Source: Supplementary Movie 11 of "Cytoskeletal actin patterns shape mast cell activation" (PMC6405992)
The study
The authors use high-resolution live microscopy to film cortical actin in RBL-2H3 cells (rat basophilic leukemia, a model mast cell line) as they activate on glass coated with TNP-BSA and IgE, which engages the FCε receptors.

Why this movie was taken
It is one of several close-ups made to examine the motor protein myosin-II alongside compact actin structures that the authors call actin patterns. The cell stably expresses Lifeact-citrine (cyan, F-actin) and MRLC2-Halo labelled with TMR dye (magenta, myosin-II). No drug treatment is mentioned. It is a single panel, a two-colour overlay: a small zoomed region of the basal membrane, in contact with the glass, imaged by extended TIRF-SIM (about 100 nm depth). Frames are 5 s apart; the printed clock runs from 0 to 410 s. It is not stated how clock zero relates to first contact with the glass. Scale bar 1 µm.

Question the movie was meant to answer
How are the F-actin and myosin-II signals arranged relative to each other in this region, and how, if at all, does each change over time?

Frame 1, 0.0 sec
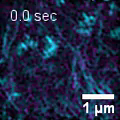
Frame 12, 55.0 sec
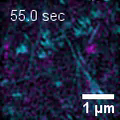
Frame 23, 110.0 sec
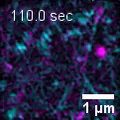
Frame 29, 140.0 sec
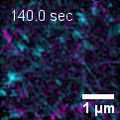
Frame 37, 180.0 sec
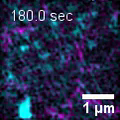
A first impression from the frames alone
An early pattern keeps its site for about 220 s while its filaments are rebuilt every few frames. Seen: F-actin occupies nearly the same spot, within roughly 0.1-0.2 µm by eye, from 0 s to about 220 s. Over that time it changes from several angular strokes to a diffuse patch (125 s), a compact focus (175-185 s) and a star (195 s), with MRLC2 mostly beside it. The notes stress rapid remodelling and later dispersal, but the site outlasts each arrangement many times over. Inference: a membrane-anchored nucleation site, such as a receptor cluster, clathrin structure or adhesion, may hold nucleators while the actin turns over. The move from multi-stroke to single focus may be one site changing its output rather than one structure replacing another.

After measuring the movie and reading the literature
Actin patch stays put while its shape changes
In one activating mast cell, one faint half-micrometre actin patch held its spot to within about 50 nanometres for nearly four minutes while its outline kept changing; what holds it there was not tested.

What cannot be said comes first. Nothing in this movie labels Arp2/3, clathrin, adhesions or receptor, so what nucleates or holds the patch is untested, and the full claim rests on one site in one cell.

What is seen is firm. The faint pattern noted by the first reader keeps its place more tightly than they judged: F-actin peaks fall there in 47 of 47 frames, against 24-29 at the next best spots and at most 13 in shifted stacks. Position varies by about 40 nm, and displacement shows no steady growth after 40 s, though the measuring window also limits it. The patch fades at about 230 s, returns weakly at 245-255 s, then goes dark.

Its outline changes within 10-20 s, but nearby background decays as fast, so this is not evidence of special turnover. Fine texture is also better kept here than in the neighbour: a core persists and its surroundings change. The proposed switch from many strokes to one focus is not supported, and myosin is not enriched on the core.

How general is it? In the parent movie S9, 16 real sites have runs of 220 s or more, but 14 are bright wave patches and this is the only dim one; the median linked peak lasts 30 s. The dim neighbour in the crop wanders. In S3, three sites hold for 46-49 of 50 frames, and four drawn-out sites change shape around a fixed point; they are few, and 50 s cannot test 220 s. In S6, 344 of 372 sites fixed for 150 s or more exceed all eight Arp2/3 control points, as expected from known co-localisation. So fixed sites occur in the 3 cells measured but are a minority where that was measured.

The best reading is an immobile nucleation site, probably Arp2/3-driven, with a lasting core. A vortex or aster that simply does not move remains a strong rival. A receptor cluster is less likely, because clusters move freely ahead of the wave.

The source paper holds part of this: little migration over 10 s, but propagation over 110 s, and a kymograph and traces of stationary Arp2/3-actin patterns lasting minutes (Fig. 3e-f). HeLa work gives the same principle, with Arp2/3 dwelling about 20 s at asters. What is left is a measured single case of site outlasting shape: modest interest.

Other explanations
(The first two are not exclusive of the anchors below; the numbers are judgements.)
(a) Passing or chance patches: under 3%. 47/47 against at most 13 by chance.
(b) A self-sustaining pattern (rotating vortex or aster) with no separate anchor, the authors' view: about 35%. For: limited migration around median positions over 10 s and rotating vortices. Against: MSD without steady rise to 160 s, though friction with the membrane, or the limited centroid window, could give that.
(c) Adhesion, podosome-like core or glass-bound antigen spot: about 30%. For: immobility. No test.
(d) Clathrin plaque with N-WASP/Arp2/3 actin: about 20%. For: abstract only. No test.
(e) FceRI cluster: about 10%. Against: clusters move freely in the actin-free zone and ahead of the wave; for: they become immobile at the centre.
(f) Imaging artefact: under 3%; the site goes dark and flickers.

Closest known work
NEAREST: PMC6405992 (source, opened): Fig. 3e-f already shows a stationary Arp2/3-actin pattern over minutes in this cell type. Left as new: the measured confinement (about 50 nm over about 230 s) and the comparison of site lifetime with shape lifetime, for one site.
PMC5316839 (HeLa, passages opened): Arp2/3 dwell time 20+/-10 s at asters while patterns remain; vortices turn into stars and asters. Differs: no one-site history or displacement curve in the passages read.
PMC5708734 (NRK, passages opened): actin clusters with N-WASP/Tks4/Tks5 visits under 1 s. Differs: clusters there drift by myosin II-dependent directed diffusion.
PMC6917489 (B cells, passages opened): Arp2/3 foci, most under 5 s. Differs: far shorter.
PMC4355629, PMC5511353: abstracts only, leads and not tests.

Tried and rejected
Passing or random patches: rejected. Fixed-pattern artefact: rejected. One-way change from strokes to focus: not supported. Myosin enriched at the core: not found. Shape decay special to the pattern: rejected, background decays alike.
Generality among dim patterns: not supported in S9. Of 23 sites listed with runs of 220 s or more, 6 lie on the scale bar and 1 at the image border; of the 16 left, 14 are bright (contrast 89-136), one is intermediate (66), and this site is the only dim one (41). The count of 68 sites with runs of at least 100 s also includes scale-bar and cell-edge points. Linking allowed steps of at most 5 px, which favours still tracks. The wandering neighbour is a counter-example in the same crop.
Keyword search of the source paper for lifetime, stationary, clathrin, podosome, drift: only the migration passage matched.

